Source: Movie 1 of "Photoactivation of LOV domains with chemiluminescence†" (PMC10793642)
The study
The authors test whether blue light made by a chemical reaction (luminol and H2O2, catalysed by horseradish peroxidase, HRP) can switch light-sensitive LOV domain proteins, using coated beads, giant unilamellar vesicles (GUVs) and neutrophil-like cells.

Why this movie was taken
It tests light made inside a vesicle. This is a cell-free sample: GUVs loaded with HRP, with iLID (a LOV protein that binds Nano under blue light) attached to the outer membrane. Nano-mOrange (200 nM) is in the solution outside; luminol and H2O2 (probably 200 and 500 µM) are added externally. Red: DiD, membrane dye. Green: Nano-mOrange. Single merged confocal panel; printed clock 00:00:00 to 02:00:00 (2 h). Scale bar 10 µm.

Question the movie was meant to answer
Does the distribution of Nano-mOrange around the vesicles change over time, and if so when and where?

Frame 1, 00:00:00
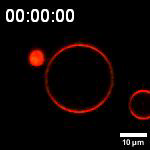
These vesicles are a cell-free signalling circuit: a lipid bilayer encloses HRP and carries iLID on its outer face, with Nano-mOrange dissolved outside. Luminol and H2O2 must cross the membrane to reach the enzyme, whose reaction then emits blue light within the lumen. In other work, blue light makes iLID's flavin bond to a cysteine; a helix unfolds and exposes a peptide that Nano binds, tightening affinity from about 4.7 to 0.13 µM, and the lit state decays with a half-time near 18 s (PMC12378535). At 200 nM, Nano should therefore bind weakly in the dark and substantially when lit, though the same source notes a smaller, roughly fourfold switch for iLID on supported bilayers. Lasting light-dependent recruitment needs continuing light. The experiment asks whether light made inside can pull Nano onto the outside.

At time zero the membrane appears largely unoccupied by Nano. DiD outlines an intact, round vesicle about 25 µm across in this section and a smaller neighbour. The faint mOrange signal is strongest where DiD is brightest, so much of it is probably channel overlap rather than bound Nano. DiD's weaker flanks probably reflect excitation polarisation rather than lipid domains. The lumen and the bath are equally dark, so dissolved Nano is too dilute to show at this display setting. The compact DiD-rich body is probably a lipid aggregate or multilamellar vesicle.

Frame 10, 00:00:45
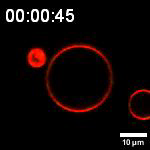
The circuit has not visibly recruited Nano in these first 45 seconds. DiD still dominates both membranes, and the mOrange trace on the larger vesicle's flanks only flickers, with no sustained rise around the rim. A soluble protein can diffuse across a vesicle's width in seconds, so Nano's delivery is probably not the limit. More likely, luminol and H2O2 are still entering the lumen, or the HRP reaction has not yet emitted enough blue light to hold an appreciable fraction of iLID in its open state. The frames cannot separate these.

The bilayers stay intact. The larger vesicle's cross-section narrows by about 3% while the compact body's widens and reveals a dark, irregular interior, so a small focal shift is likelier than osmotic shrinkage, though that is not excluded. The hollow favours a multilamellar or vesicle-filled liposome over the solid aggregate I also suggested. Its mOrange-channel signal weakens, so it shows no recruitment.

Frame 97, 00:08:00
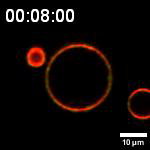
Nano is now accumulating on both vesicles. On the larger one mOrange rises above its starting level at about 3 minutes and climbs steeply, more than doubling around the whole rim by 8 minutes. It spreads nearly evenly and is slightly stronger at the poles; the flanks only look most enriched because DiD is weak there. A bright mOrange spot on one flank at 6:45 lasts a single frame, so it is probably a passing aggregate.

This minutes-long rise fits substrates entering the lumen and HRP's light progressively shifting iLID into its high-affinity state. Slow dark-state binding or slow mixing of Nano could look similar without a dark control. DiD bleaching cannot account for it, because DiD barely changes while mOrange doubles.

The smaller vesicle starts within about half a minute of the larger and gains nearly as much mOrange per length of rim, so neither its size nor its contents noticeably limit it so far. The compact body gains mOrange too, and its hollow repeatedly changes shape, suggesting mobile internal membranes or a shifting optical section. DiD-rich spots with no matching rise in mOrange ride along the larger vesicle's rim from about 4:30, probably small lipid particles touching it.

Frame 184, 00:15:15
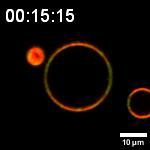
Nano keeps building up on both vesicles with no plateau yet, but more slowly: the larger rim's gain falls from roughly 15–20 units per minute at 3 to 8 minutes to 4–5 by 12 to 15 minutes, on the display scale. Recruitment still spans the whole rim, and the slightly brighter flank at 9:15 fades, so it is no lasting cluster. A DiD-rich spot near one pole at about 8:30 to 9:15 shows no matching Nano and is probably a lipid particle.

Weak dark-state binding should probably equilibrate within a minute or so, making this longer climb easier to explain by HRP light increasing the open iLID fraction. Slow mixing of Nano could still contribute. DiD has fallen by only about 10% since the start, so it exaggerates the shift but does not create it.

The smaller vesicle tracks the larger closely, at about 85–90% of its mOrange signal per length of rim. It could be lit by its own HRP, or both could respond to light or enzyme in the shared bath.

The compact liposome gains mOrange as its hollow narrows; specific binding remains uncertain. The larger vesicle's section now widens by about 2%, reversing its earlier narrowing, which fits drifting focus better than osmotic shrinkage.

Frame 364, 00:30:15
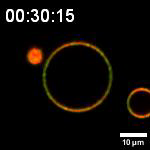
Nano is still arriving on both vesicles, but recruitment is slowing: mOrange on the larger rim rises by about a fifth between 15 and 30 minutes, at roughly half its 12-to-15-minute pace by the end. The gain is spread around the whole rim, flanks included, and brief bright patches do not last, arguing against stable iLID clusters. DiD falls by about 15% in the same interval, so the larger vesicle's shift from DiD toward mOrange is part new Nano and part fading dye.

If binding depends on light, iLID's half-minute-scale reversion means HRP must still be emitting at half an hour. Probably the outside solution keeps resupplying luminol and H2O2 through the bilayer, prolonging the reaction. The slowing could mean that most iLID is already open, that sites or available Nano are limiting, or that light output is levelling.

The smaller vesicle gains mOrange by about a third and does not fall behind; it merely looks less changed because its poles keep their DiD. The compact liposome's section shrinks by roughly 12% and its hollow fills in, and the smaller vesicle's narrows by about 2%, while the larger vesicle's widens by about 2%. These opposite changes suggest focal or vertical drift rather than shared osmotic change.

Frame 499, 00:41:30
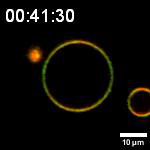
Nano accumulation on the larger vesicle is nearing completion: mOrange rises by only about 8% between 30 and 41 minutes and hardly at all on the flanks, while DiD falls by about 12%. Most of the poles' drift from DiD toward an even blend is therefore dye loss. The brighter flank beside the compact liposome at 41:30 appears in that frame only and is not evidence for local recruitment. If binding needs light, HRP still supplies enough to offset iLID's dark reversion.

The smaller vesicle gains more, about 15%, and its mOrange per length of rim now almost equals the larger's. Its poles still look DiD-rich because they lose much less DiD, not because they hold less Nano. Part of that difference is probably geometric: a rising focal plane cuts the smaller membrane at a growing tilt, packing more dye into its rim, while the larger vesicle's wall becomes steeper and dimmer. Faster dye oxidation by HRP chemistry in the larger vesicle is another possibility.

The larger section widens by about 2% while the smaller vesicle's narrows by about 3% and the compact liposome's shrinks. If all rest on the chamber floor, a rising focal plane explains this without swelling.

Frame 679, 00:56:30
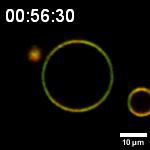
Nano occupancy on the larger vesicle has nearly reached a steady level: mOrange rises only about 3% between 41 and 56 minutes and not clearly on the flanks, while DiD falls by about 12%, which explains most of the poles' remaining shift. A plateau would mean HRP light is balancing iLID's reversion, or that binding sites or available Nano are limiting.

The smaller vesicle still gains about 10%, and its mOrange per length of rim now equals or slightly exceeds the larger's. Much of this late gain could be geometric, as the optical section reaches its tilting upper wall; allowing for that slope, the two membranes carry similar Nano. Its poles become a near-even blend after about 46 minutes.

A DiD-rich spot enters the larger vesicle's rim at about 47:30 and travels along it in one direction, fading and returning near 54 minutes, until about 56:45. It covers some 20 µm in about 9 minutes and shows no matching mOrange, so it is probably a lipid particle carried along or rolling over the membrane, or the vesicle itself slowly turning, rather than an iLID–Nano cluster. The compact liposome keeps dimming, consistent with continued focal drift.

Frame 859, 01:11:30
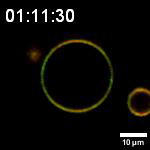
The larger vesicle has begun to lose mOrange signal: after its peak at about 50 to 57 minutes the rim dims by roughly 14% by 70 minutes, all the way round, flanks and poles together. The loss is modest and most of the recruited signal remains. DiD fades by a similar fraction over the same interval, so the merged blend looks steady while both components fall.

Partial release of Nano, as HRP's light weakens and a smaller fraction of iLID stays open, would produce this, since open iLID decays with a half-time of tens of seconds and the membrane should follow the light closely. In other work, HRP held in about 550 µM peroxide without another substrate is gradually inactivated (PMC10435507). Bleaching or oxidation of mOrange, or a change in detection, would look similar. The signal's survival means HRP is probably still turning over luminol, unless binding is light-independent or imaging light sustains it.

The smaller vesicle dips by only about 4%, or somewhat more once its sloping wall is allowed for, so whatever changes is either weaker there or partly masked.

The compact liposome dims in both channels, most clearly after 61 minutes, while the larger section widens by about 1%, fitting further focal drift.

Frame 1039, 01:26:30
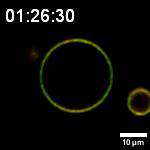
The larger vesicle's Nano signal has steadied at a lower level: from 71 to 86 minutes its mOrange holds around the whole rim, neither recovering nor falling further. DiD keeps fading, by about 12%, and that dye loss alone moves the poles toward mOrange; it is not new binding.

A stable lower level would fit HRP light settling at a reduced output, with iLID opening and reverting in balance, though a light-independent pool of Nano would also hold steady. A lumen of about 10 picolitres draws on a far larger bath of luminol and H2O2, so substrate may last, and the enzyme's own survival in peroxide is probably the tighter limit. The movie cannot separate these.

The smaller vesicle's mOrange rises by about 10% and its rim is now clearly brighter in Nano than the larger's, although it remains richer in DiD. Its section narrows by about 5% as the larger one widens by about 1%, so the plane is cutting an increasingly sloped wall and part of the gain is geometric. The compact liposome nearly vanishes, mostly after 74 minutes, again consistent with a rising focal plane.

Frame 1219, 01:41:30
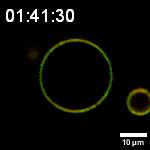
The circuit is holding: from 86 to 101 minutes the larger vesicle keeps Nano around its whole rim, with at most a few per cent lost, mainly on the flanks. With an iLID half-time near 18 s in other work (PMC12378535), this interval spans dozens of reversion times, so if binding is light-dependent the iLID open now was opened recently. Membrane occupancy should then report light output almost directly, unless the open fraction is saturated or rebinding on the crowded membrane slows release, so the hold suggests fairly steady light or binding that does not need it.

DiD on the larger vesicle continues its smooth decline, by about 10%, beneath the flicker of the poles. The smaller vesicle stays richer in DiD and still gains slightly in mOrange.

Focal drift continues: the smaller section narrows slightly while the larger widens by less than 1%, and the compact liposome stays barely visible. DiD-rich spots travel along the larger vesicle's rim at 95:30 to 98:00, and one lies on a flank at 99:30; like the earlier one, they are probably lipid particles on the membrane rather than iLID–Nano clusters. The serrated flank at 101 minutes is probably slight motion between scan lines, not membrane remodelling.

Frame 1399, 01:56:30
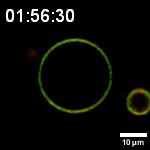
The circuit stays in its recruited state to nearly two hours: the larger vesicle keeps Nano around its whole rim with almost no net change from 101 to 116 minutes, the flanks easing down and the poles up by a few per cent. The poles' slow move toward mOrange is mostly DiD loss, which continues at about 10% over the interval. The smaller vesicle's mOrange rises by about 5% more and remains brighter than the larger's, while its membrane also keeps more DiD; an increasingly sloped section probably contributes to both.

The main redistribution, from solution onto the outer membrane, therefore happened early: about 40% of the larger vesicle's gain by 8 minutes, 85% by 30 minutes, and the peak at 50 to 57 minutes. A partial loss of signal followed, then a hold of some 45 minutes. HRP light balancing iLID's reversion remains plausible for the hold, and falling light for the loss, but nothing here measures light. Quenching the reaction, or omitting luminol, would test whether the remaining Nano leaves in the dark.

The continuous, round rim shows no gross membrane failure after prolonged peroxide exposure. Leakage cannot be judged from the dark lumen, because Nano in the bath is equally invisible. The compact liposome remains barely visible.

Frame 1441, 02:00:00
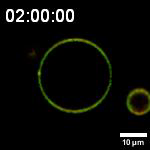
The circuit ends the two hours still recruited: the larger vesicle keeps Nano around its whole rim, with mOrange unchanged over the last few minutes. That is still about ten iLID half-times if the decay is near 18 s, so if binding is light-dependent, HRP is probably still lighting the membrane.

A small spot rich in both DiD and mOrange appears on the larger vesicle's flank in the final frame only, close to where a similar spot appeared at 1:39:30. Its DiD content suggests a lipid particle or small liposome touching the membrane rather than an iLID–Nano cluster, but its persistence is unknown.

Overall, Nano builds up from about 3 minutes around both membranes on nearly the same time course, peaks on the larger at 50 to 57 minutes, drops by about 14% by 70 minutes, then holds. The smaller vesicle shows only a slight dip and ends with the stronger mOrange rim, partly because the section cuts its sloping wall. DiD has meanwhile fallen by about 60% on the larger vesicle, which exaggerates the late shift of its merged signal. The early rise fits internally generated light, without proving it.

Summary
These vesicles are a cell-free light circuit. Luminol and H2O2 added outside should cross the bilayer to encapsulated HRP, whose reaction makes blue light in the lumen; opened iLID on the outer face should then bind Nano-mOrange from the bath. The light, the chemistry and iLID's state are inferred; the movie shows only DiD and mOrange.

For the first 2 minutes DiD dominates both vesicles. Nano rises from about 3 minutes on both, around the visible rim: the larger reaches about 40% of its gain by 8 minutes, 63% by 15 and 85% by 30, peaking at 50 to 57 minutes. It then loses about 14% of its mOrange by 70 minutes and holds until 2 h. The smaller vesicle follows nearly the same course, dips little and ends brighter in mOrange. Because lit iLID decays with a half-time near 18 s in other work (PMC12378535), a light-dependent hold implies continued illumination, probably from HRP.

DiD falls throughout on the larger vesicle, by about 60%. The larger section widens, the smaller one narrows and the compact liposome nearly vanishes; after the first minute a focal plane rising by roughly 2 µm over spheres resting on one floor accounts for the two vesicles' sizes.

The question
Yes: Nano-mOrange redistributes onto the membrane, evenly around both visible rims. The frames at 0:00, 8:00 and 15:15 show the onset best; 56:30 shows the peak, 1:11:30 the partial loss, and 1:26:30 and 2:00:00 the hold. No lasting Nano patch appears; the travelling bright spots are mainly DiD-rich.

The movie answers where and when clearly, but how much only partly, because DiD loss and focal drift affect the merged signal. It does not establish the cause: without dark, luminol-free or HRP-free vesicles, slow dark binding or imaging light remains possible. If this is Movie 2, the recruited protein would be BcLOV4-mCherry; however, the ring here is smooth, whereas the paper's other vesicle movie shows patchy binding, and BcLOV4 forms punctate hot spots in cells (PMC9308134), so iLID and Nano are likelier.

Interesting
Size makes little difference. With equal HRP concentration and uniform emission, light reaching the membrane should scale with radius, so a vesicle less than half as wide should receive less; yet both recruit on nearly the same course. iLID may be close to saturation, light or enzyme may be shared through the bath, or binding may not need light. Confidence: similarity moderate, cause low, with only two vesicles. Test: many sizes, with HRP and iLID labelled, mixed with HRP-free vesicles to detect light or enzyme from neighbours.

The larger vesicle's mOrange falls between 57 and 70 minutes, then holds for 50 minutes. Weakening HRP light, bleaching or oxidised mOrange could cause the fall; resupplied substrate or light-independent binding could sustain the rest. Confidence: fall and persistence high, mechanism low. Test: record luminescence alongside binding, then quench with azide or catalase and watch for release.

DiD weakens smoothly on the larger vesicle and less on the smaller. Bleaching or peroxide chemistry probably removes dye from both, and the changing tilt of the section explains part of the difference; losing DiD might also relieve energy transfer from mOrange, exaggerating recruitment. Confidence: loss high, cause low, energy transfer low. Test: separate channels, mOrange lifetime, DiD-free vesicles and peroxide-only controls.

